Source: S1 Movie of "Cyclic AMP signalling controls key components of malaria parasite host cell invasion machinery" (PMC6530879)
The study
The authors conditionally disrupt genes of the cAMP pathway in Plasmodium falciparum blood stages, grown in human erythrocytes, and test what the pathway does around egress (rupture of a mature schizont, releasing merozoites) and invasion of new erythrocytes.

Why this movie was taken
It compares two populations of the PKAc-HA:loxP line in one field. PKAc is the catalytic subunit of cAMP-dependent protein kinase. Rapamycin (RAP), given earlier at ring stage, excises the part of the gene encoding the catalytic domain; DMSO is the vehicle control. Before filming, the DMSO-treated schizonts were briefly stained with Hoechst, a DNA dye (blue); the RAP-treated schizonts were not stained. Single panel: differential interference contrast (grey) with Hoechst overlaid. The clock at top left runs from 0:00:00 to about 0:30:10, read as about 30 min; 271 frames, so about 6.7 s apart if evenly spaced. Scale bar 10 µm.

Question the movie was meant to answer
Does loss of PKAc change whether, or when, schizonts rupture compared with control schizonts in the same field?

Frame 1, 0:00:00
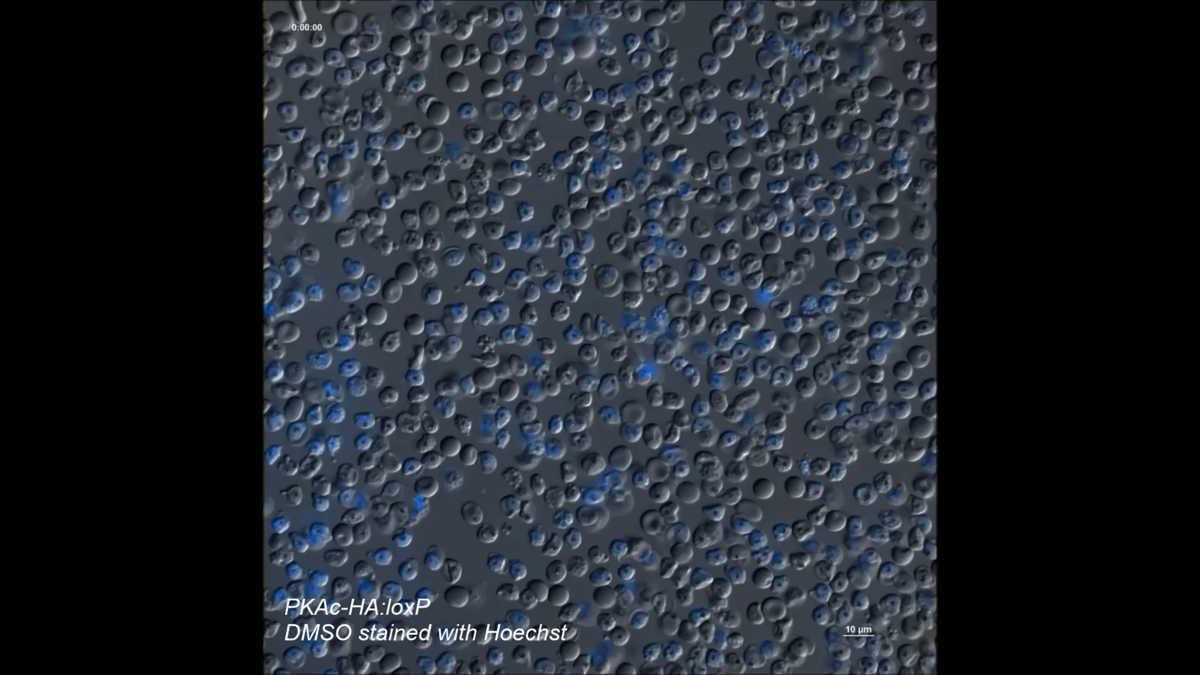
Each parasite here is a *Plasmodium falciparum* schizont that has divided into merozoites inside a vacuole within its host erythrocyte. In wild-type parasites, cGMP-dependent protein kinase triggers release of the protease SUB1. The vacuole membrane then breaks, followed minutes later by the erythrocyte membrane, and the freed merozoites can invade new cells. cAMP acts by releasing PKAc from its regulatory subunit. Excising the catalytic domain therefore tests whether PKAc activity is also needed for rupture or its timing, or only for a later step such as invasion.

At the start, most schizonts of both populations are still intact and intermixed, so they share the same medium and temperature. Many cells contain a compact dark spot, probably haemozoin, the crystallised waste of haemoglobin digestion. Those with Hoechst-stained parasite DNA are controls, and unstained ones with pigment or a lumpy interior are probably RAP-treated. Smooth, unstained cells are more likely uninfected erythrocytes, which lack DNA, so absence of Hoechst alone does not identify a mutant. A few granular clusters, some stained and some not, look like merozoites from schizonts that have already ruptured, although a single frame cannot confirm this. Egress may thus have begun in both populations, and rupture must be judged against this starting state.

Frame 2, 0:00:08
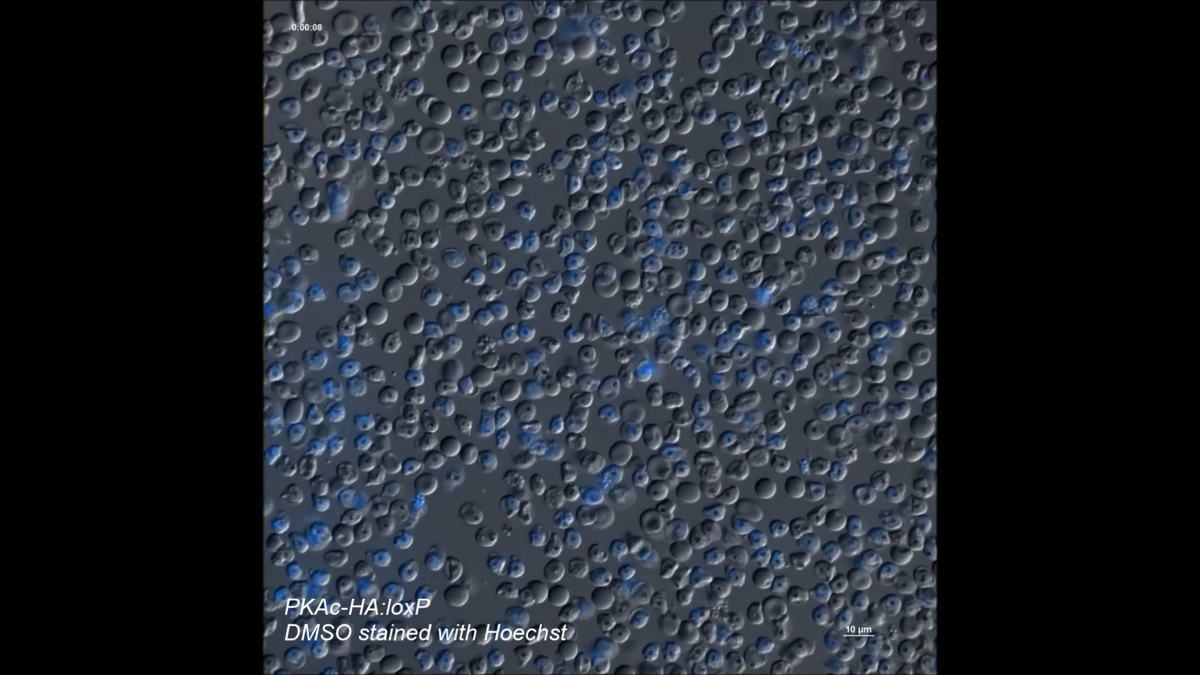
Most schizonts in both populations stay intact over these eight seconds, and no rupture can be followed clearly from start to finish. Stained and unstained infected cells mostly keep their outlines and pigment spots while shifting slightly against their neighbours, probably as they settle. One stained control cluster near the centre now resolves into separate DNA-containing grains, but it was blurred before, so it probably moved into focus rather than just releasing its merozoites.

The granular, unstained clusters seen at the start are still there, which fits merozoites lingering beside the spent residual body and pigment after earlier egress, though they could also be degenerating parasites.

The interval is too short to compare timing. In other work, the final opening of the erythrocyte membrane takes seconds or less, but the steps leading to it take minutes, so few schizonts would be expected to rupture in any one interval. Nothing yet shows that losing PKAc blocks or delays rupture.

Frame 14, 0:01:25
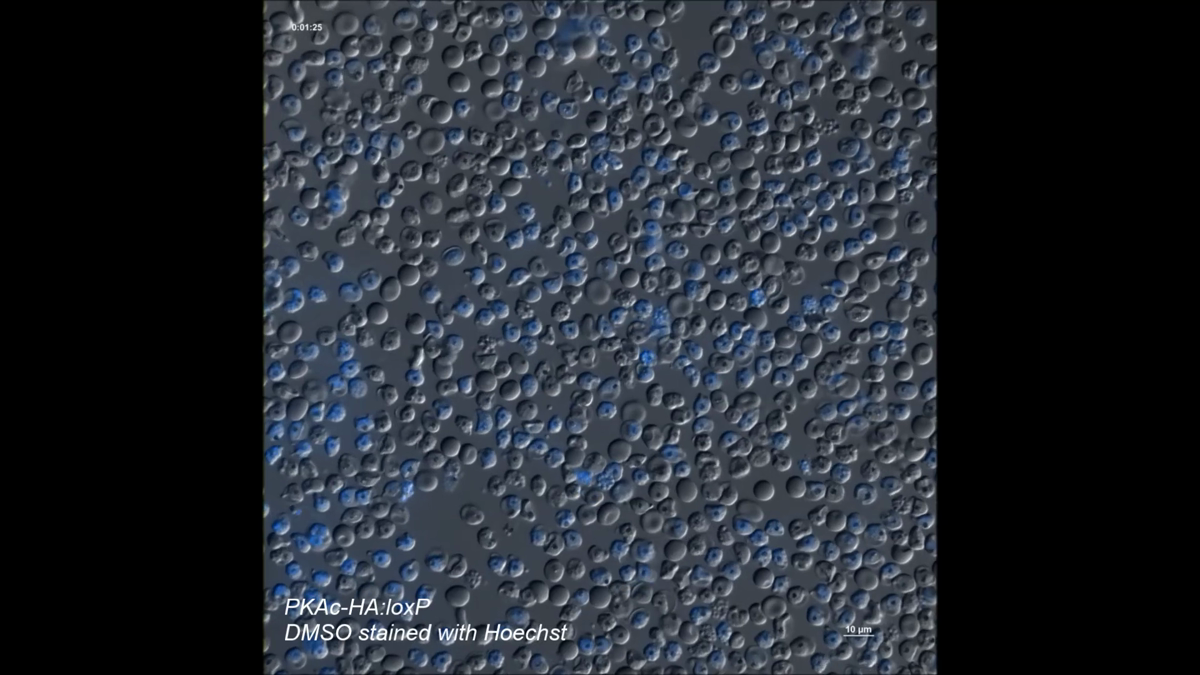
An unstained schizont ruptures within the first half minute, the first sign here that egress can proceed without PKAc. In the upper right, beside a stained cell, a rounded, pigmented, unstained schizont keeps its outline until about 0:15. By about 0:20 it is a set of separate grains, and by 0:45 the grains have spread over more than the cell's former width. It was sharply in focus beforehand, so the erythrocyte membrane really gave way, probably in seconds, and freed the merozoites. Incomplete excision or a poorly stained control could still explain a single unstained case.

Another unstained cluster, near the lower edge of the open area, is not a rupture. It begins as a pale blur, drifts a few micrometres and sharpens by 0:45, so merozoites released earlier probably settled into focus with the rest of the layer.

Among controls, a stained cluster near the centre goes from a blur to distinct DNA-containing grains within the first half minute, but its prior state is too blurred to time its rupture. Most pigmented schizonts of both kinds remain intact, so relative timing is still unresolved.

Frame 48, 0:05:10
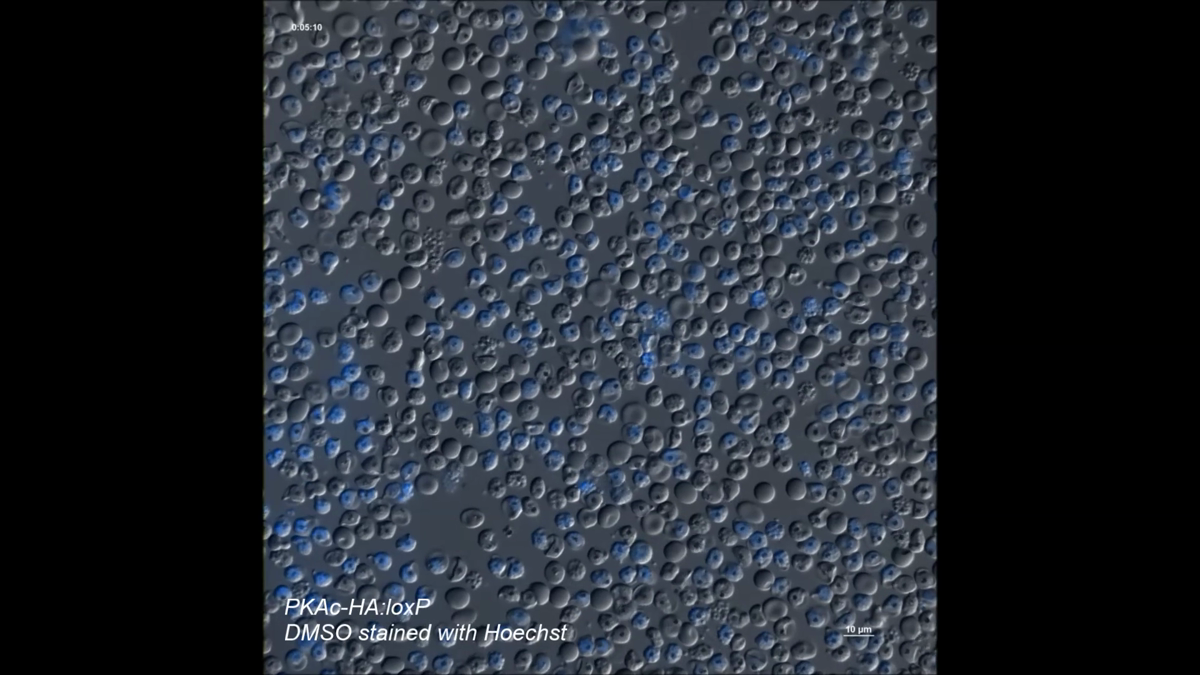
PKAc-depleted schizonts keep rupturing and releasing merozoites. The clearest case is an unstained, lumpy schizont beside a chain of smooth erythrocytes. It keeps its outline until about 2:40 and is a cluster of separate grains by 3:20. An unstained schizont just beyond it is still whole at 3:20 and has opened by 4:10, and by 5:10 the merozoites of the two have spread into one loose group. That order, with abrupt loss of the cell boundary and then slower dispersal, fits tearing of the erythrocyte membrane better than a change of focus. Several other unstained clusters have also appeared, so incomplete excision is a less likely explanation for all of them.

At least one stained control, right of the lower centre, is probably beginning to open, turning granular by 5:10, and a stained cluster left from earlier egress near the centre has scattered. Too few controls open to compare rates. Many schizonts of both kinds remain intact, and whether the released merozoites can invade cannot be judged here.

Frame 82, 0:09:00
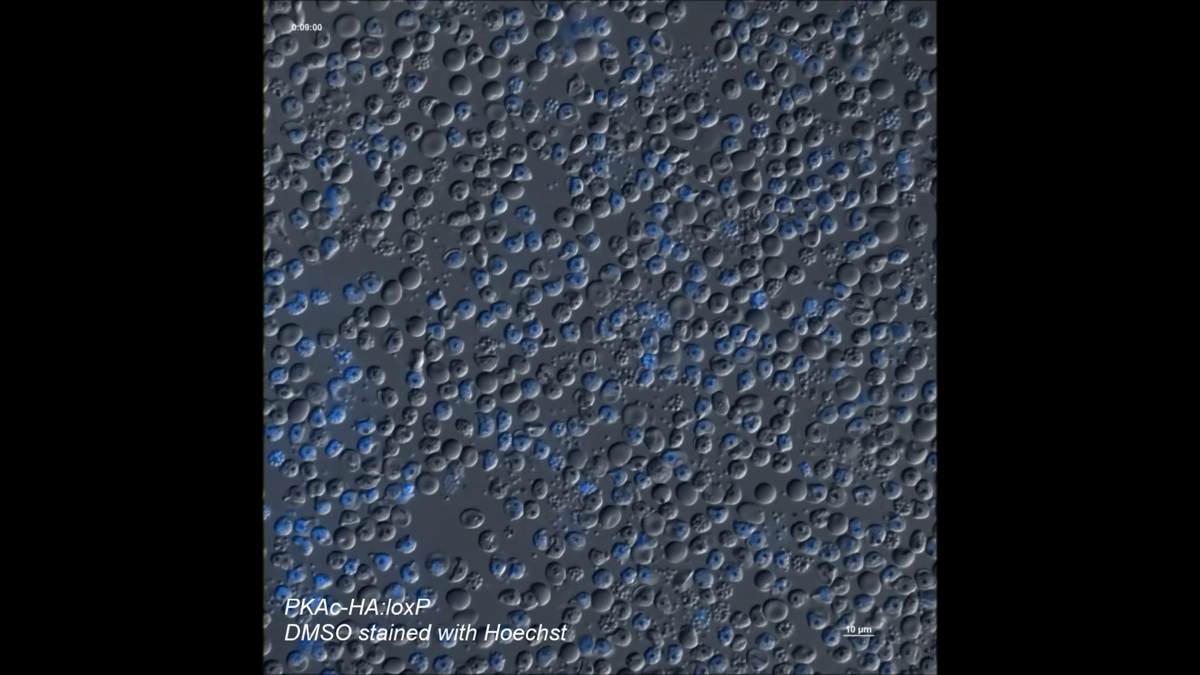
Egress is now accelerating across the field, and both populations are taking part, so PKAc looks dispensable for rupture itself. Several unstained, lumpy schizonts at the left keep their outlines until about 7:05, then appear as merozoite clusters by 7:45. Unstained clusters have also multiplied elsewhere, too widely for a few escapees from excision to be a likely explanation.

Controls now give clear cases. One stained group in the upper centre becomes granular by about 6:25 and spreads as separate DNA-containing grains by 7:45; another schizont, at the left, opens between about 7:05 and 8:20. Merozoites from the earlier unstained ruptures beside the erythrocyte chain have largely scattered. In other work, the torn erythrocyte membrane curls back and helps push merozoites apart, but that is not resolved here.

Unstained ruptures are more numerous: of cells followed from 1:25, about 25 unstained ones are lost in this interval against about 11 stained. The starting numbers were similar, roughly 250 each with some uninfected cells among the unstained, so unequal numbers do not explain the lead. Unequal maturity, or slowing of controls by Hoechst or its illumination, still could. Many schizonts remain intact.

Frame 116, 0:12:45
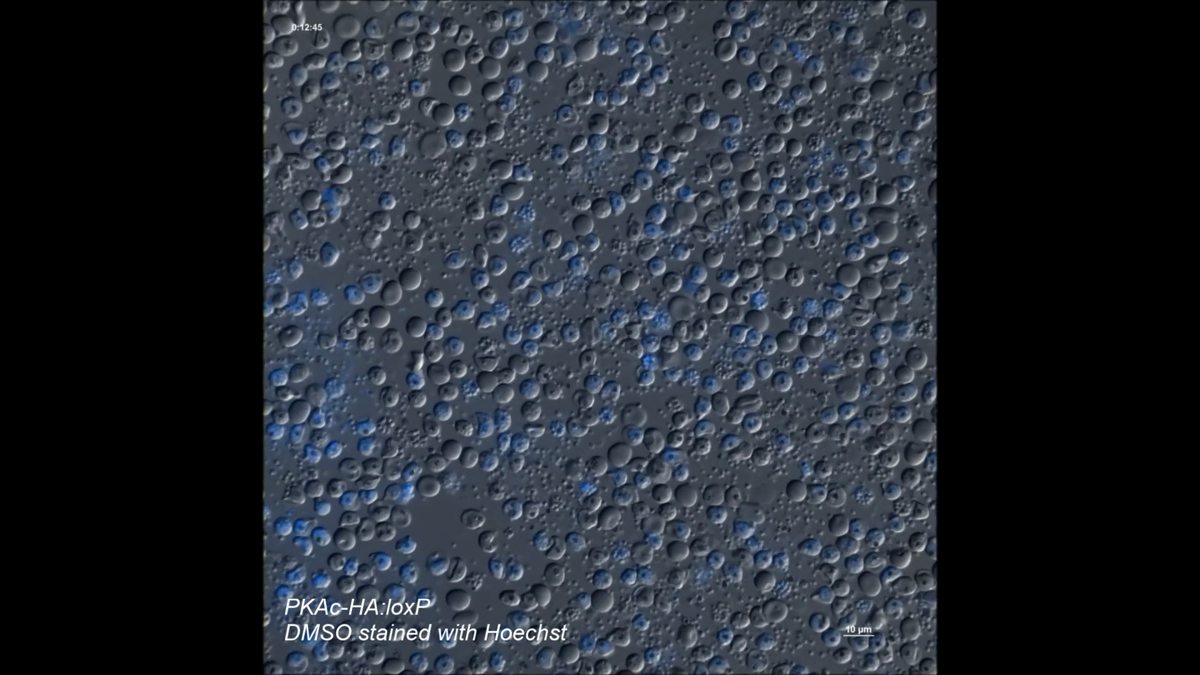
A wave of egress has now spread across the field and turned many unstained schizonts into free merozoites, strengthening the case that the parasite does not need PKAc to rupture. In the upper left, several lumpy, unstained schizonts open into clusters between about 9:45 and 12:05, and by 12:45 loose merozoites lie all around the remaining cells. Such synchrony would fit release from a reversible PKG inhibitor, often used in these assays, though the background does not mention one.

Controls are rupturing in the same window. Two neighbouring stained schizonts, still compact early on, become clusters of DNA-containing grains after about 10:50. A stained cluster at the left scatters into faint specks, supporting the concern that dispersed control merozoites are undercounted.

Many stained schizonts remain intact and most loose merozoites look unstained, so controls may be lagging, but unequal maturity or Hoechst could explain that. Merozoites now lie against smooth erythrocytes, but no entry is resolved, so invasion remains untested here.

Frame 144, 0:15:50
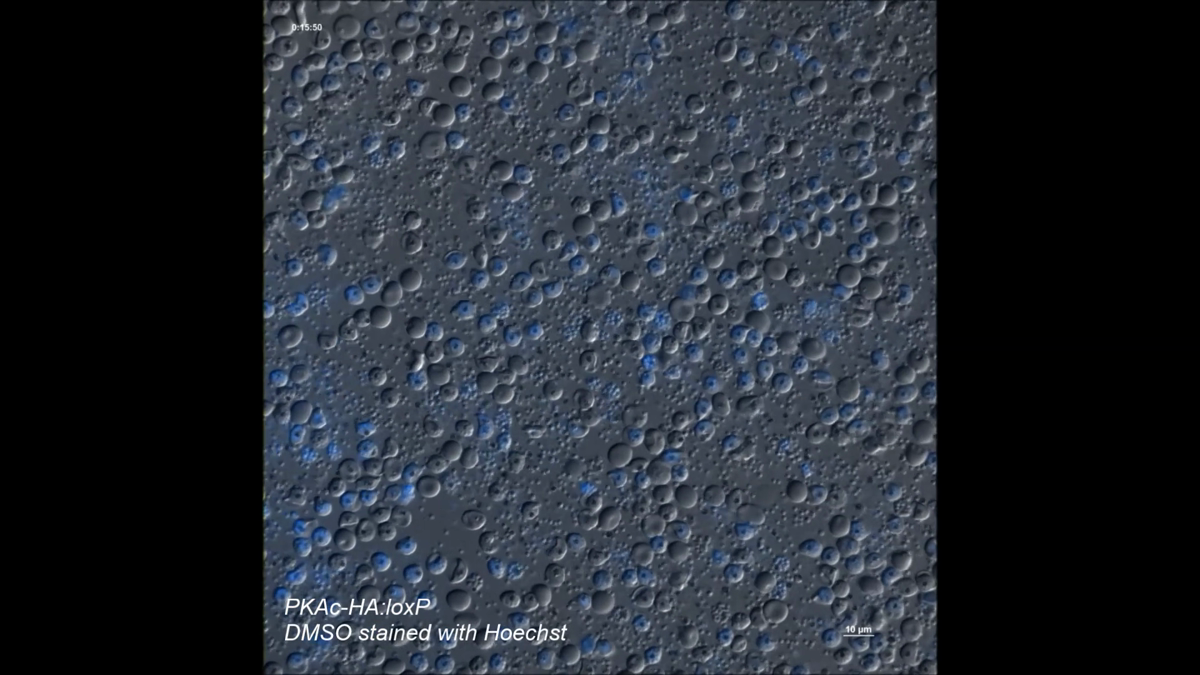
Control schizonts now reach the peak of their egress, about one interval after the unstained ones. Of cells followed from the start, about 59 stained and 33 unstained are lost here, the reverse of the previous interval, so PKAc-containing controls rupture readily but later. A stained schizont beyond the upper end of the erythrocyte chain is intact at 13:30 and scattered grains by 13:45; another, beside the chain, opens into a cluster by 13:20 and disperses within half a minute. Unstained parasites continue too: a schizont next to that control opens by about 13:28, and a lumpy one below the chain keeps its outline until about 14:00 and is a cluster of grains by 14:05.

Dispersal varies even with PKAc present. The two neighbouring control clusters from the last note stay compact until about 14:20, then loosen one after the other by 15:50. Their merozoites may have been held by residual membrane or adhesion, so a tight cluster does not precisely time rupture.

Smooth erythrocytes mostly persist, which argues against general lysis. Intact schizonts remain in both populations. The later control peak could reflect PKAc, unequal maturity or Hoechst, which this field cannot separate.

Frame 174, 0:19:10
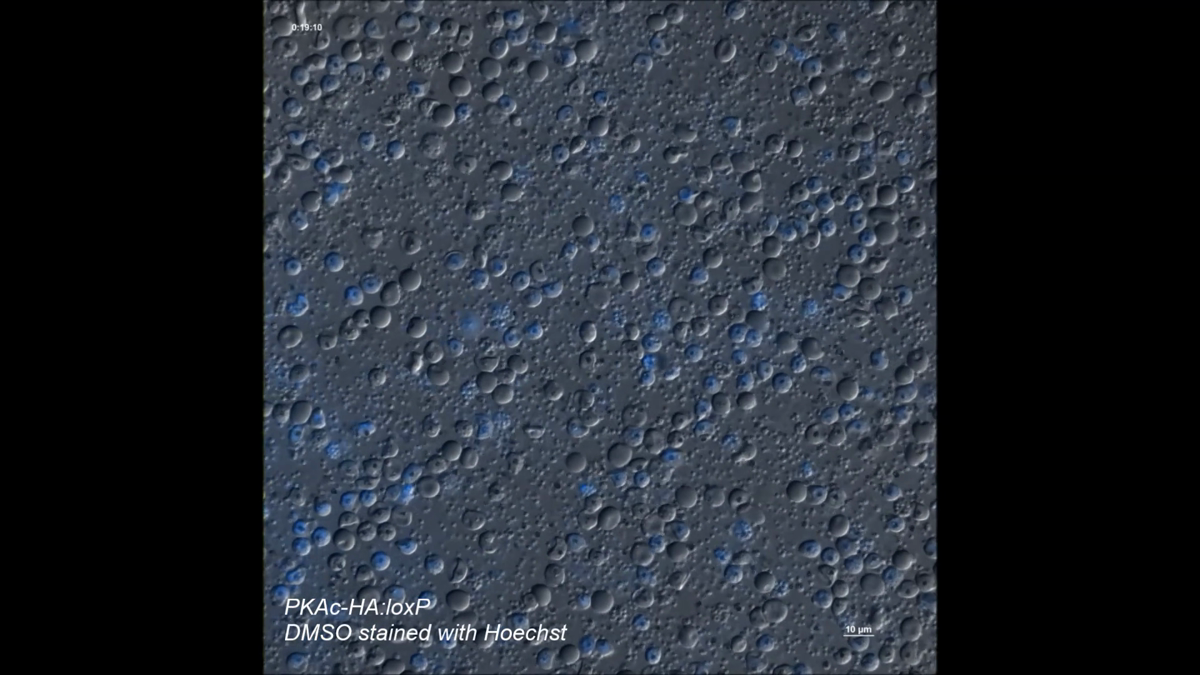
Control schizonts now supply the clearest ruptures, so egress with PKAc present is continuing strongly rather than failing. Near the lower left, a stained schizont is intact at 16:25 and dispersed by 17:00. Another, left of centre, keeps its outline until 18:40, then by 19:10 is a diffuse Hoechst patch, probably merozoites just ejected and partly out of focus.

The gap between rupture and dispersal still varies among controls: of two neighbouring stained clusters at the left, one scatters by 17:00 while the other stays compact to 19:10. This supports the view that cluster tightness is a poor clock for rupture.

Unstained schizonts have thinned out as well, and loose merozoites now dot the lower-left clearing, which was nearly empty at 15:50. More intact infected cells now seem to be stained than unstained, which could mean earlier egress without PKAc, but unequal maturity or Hoechst could do the same. Smooth erythrocytes mostly persist, with no merozoite entry resolved.

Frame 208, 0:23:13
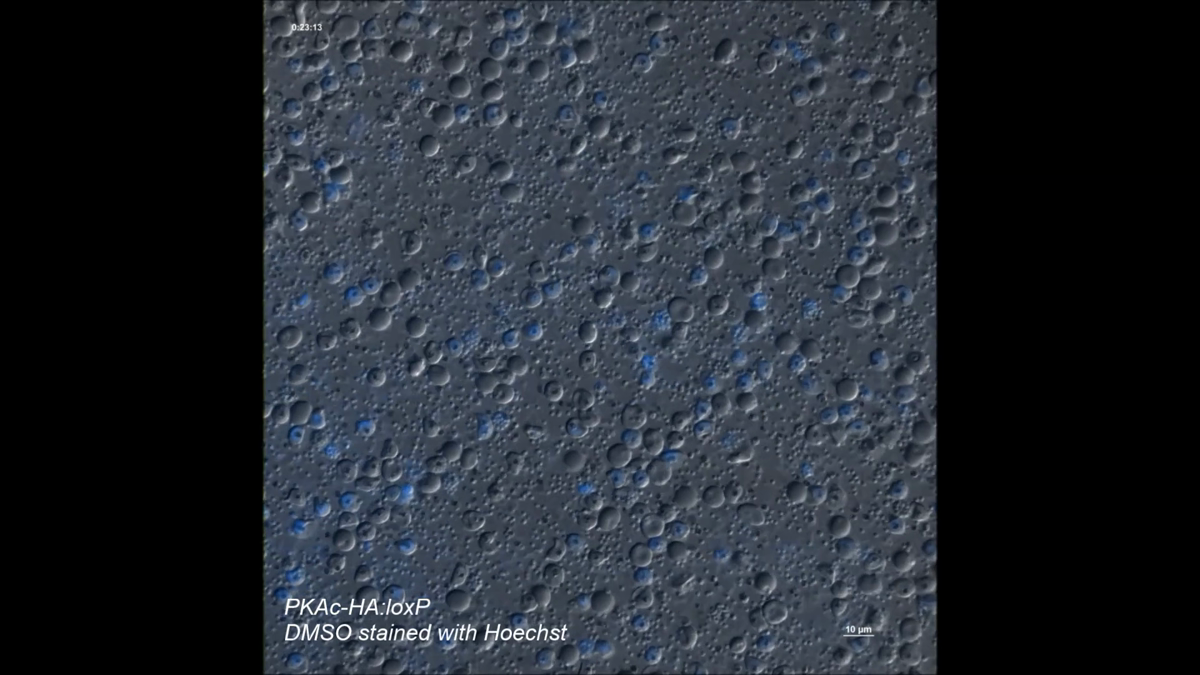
Control schizonts dominate the visible egress now. This continues the wave, with unstained schizonts already largely spent. At the lower left, one of a group of stained schizonts is lost to scattered grains by about 20:25 and a second is lost by 21:50. A nearby one is intact at 20:25, a loose cluster of DNA-containing grains at 21:05 and mostly dispersed by 21:50. Stained cells have also thinned right of centre.

The diffuse Hoechst patch left of centre resolves into grains by 19:50, supporting the reading of freshly ejected merozoites settling into focus. It is still clustered at 23:13, whereas a long-compact stained cluster at the left shrinks to a few grains only after 22:30, so dispersal remains variable.

Late control ruptures, with few recognisable unstained schizonts left, fit egress that is no later, and perhaps earlier, without PKAc, but Hoechst or unequal maturity could also contribute. Most smooth erythrocytes persist among abundant merozoites. No entry is resolved, so invasion cannot be judged.

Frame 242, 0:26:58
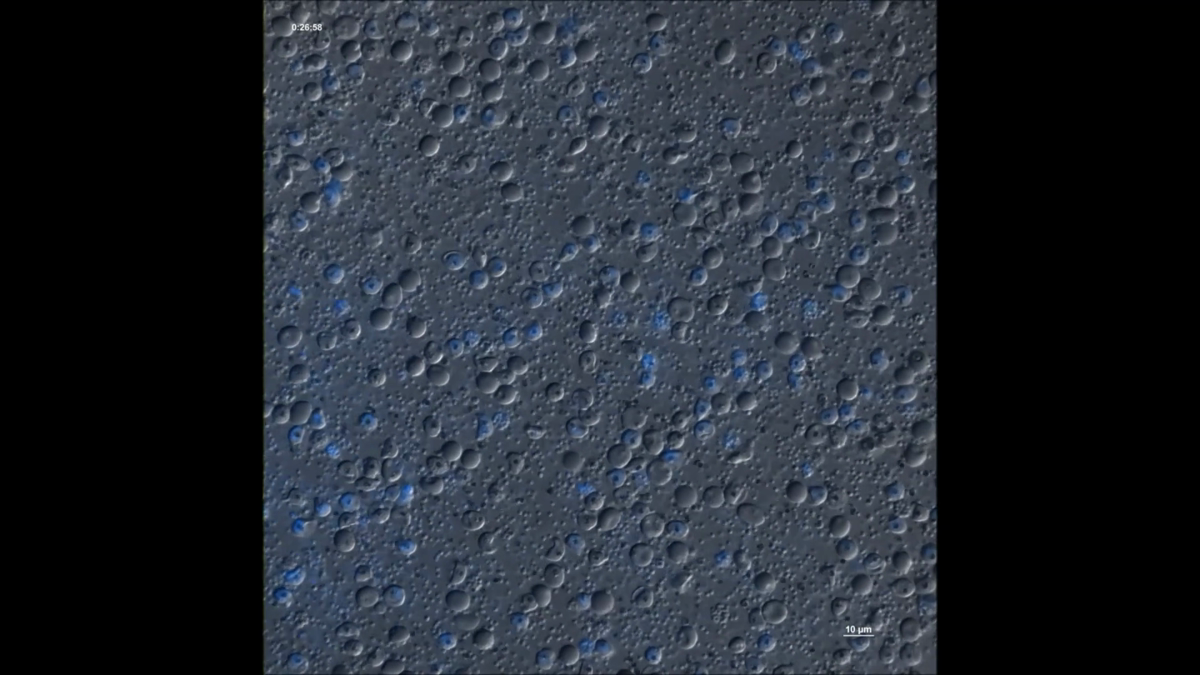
The egress wave is tapering, as most of the schizonts ready to rupture have now done so. Of the cells followed from the start, about 18 are lost here, roughly five per minute against about thirty per minute at the peak around 14 min, and the losses come from both populations. At the left, one of two neighbouring stained schizonts is intact at about 23:50 and a small knot of DNA-containing grains by about 24:10, which stays compact to the end of the interval, while its partner keeps its outline. The diffuse stained patch left of the lower centre also fades, suggesting further dispersal. Another stained control in that region becomes rounder around its pigment by about 24:28 but stays intact. Vacuole rounding can precede egress in other work, though this cell may simply have turned.

Some small, pigmented, unstained cells also persist. Remaining cells in both populations may be immature or unable to rupture. Slower egress therefore probably reflects fewer ready schizonts, and still gives no sign that PKAc is required for rupture. Many smooth erythrocytes persist among the merozoites, with no resolved entry.

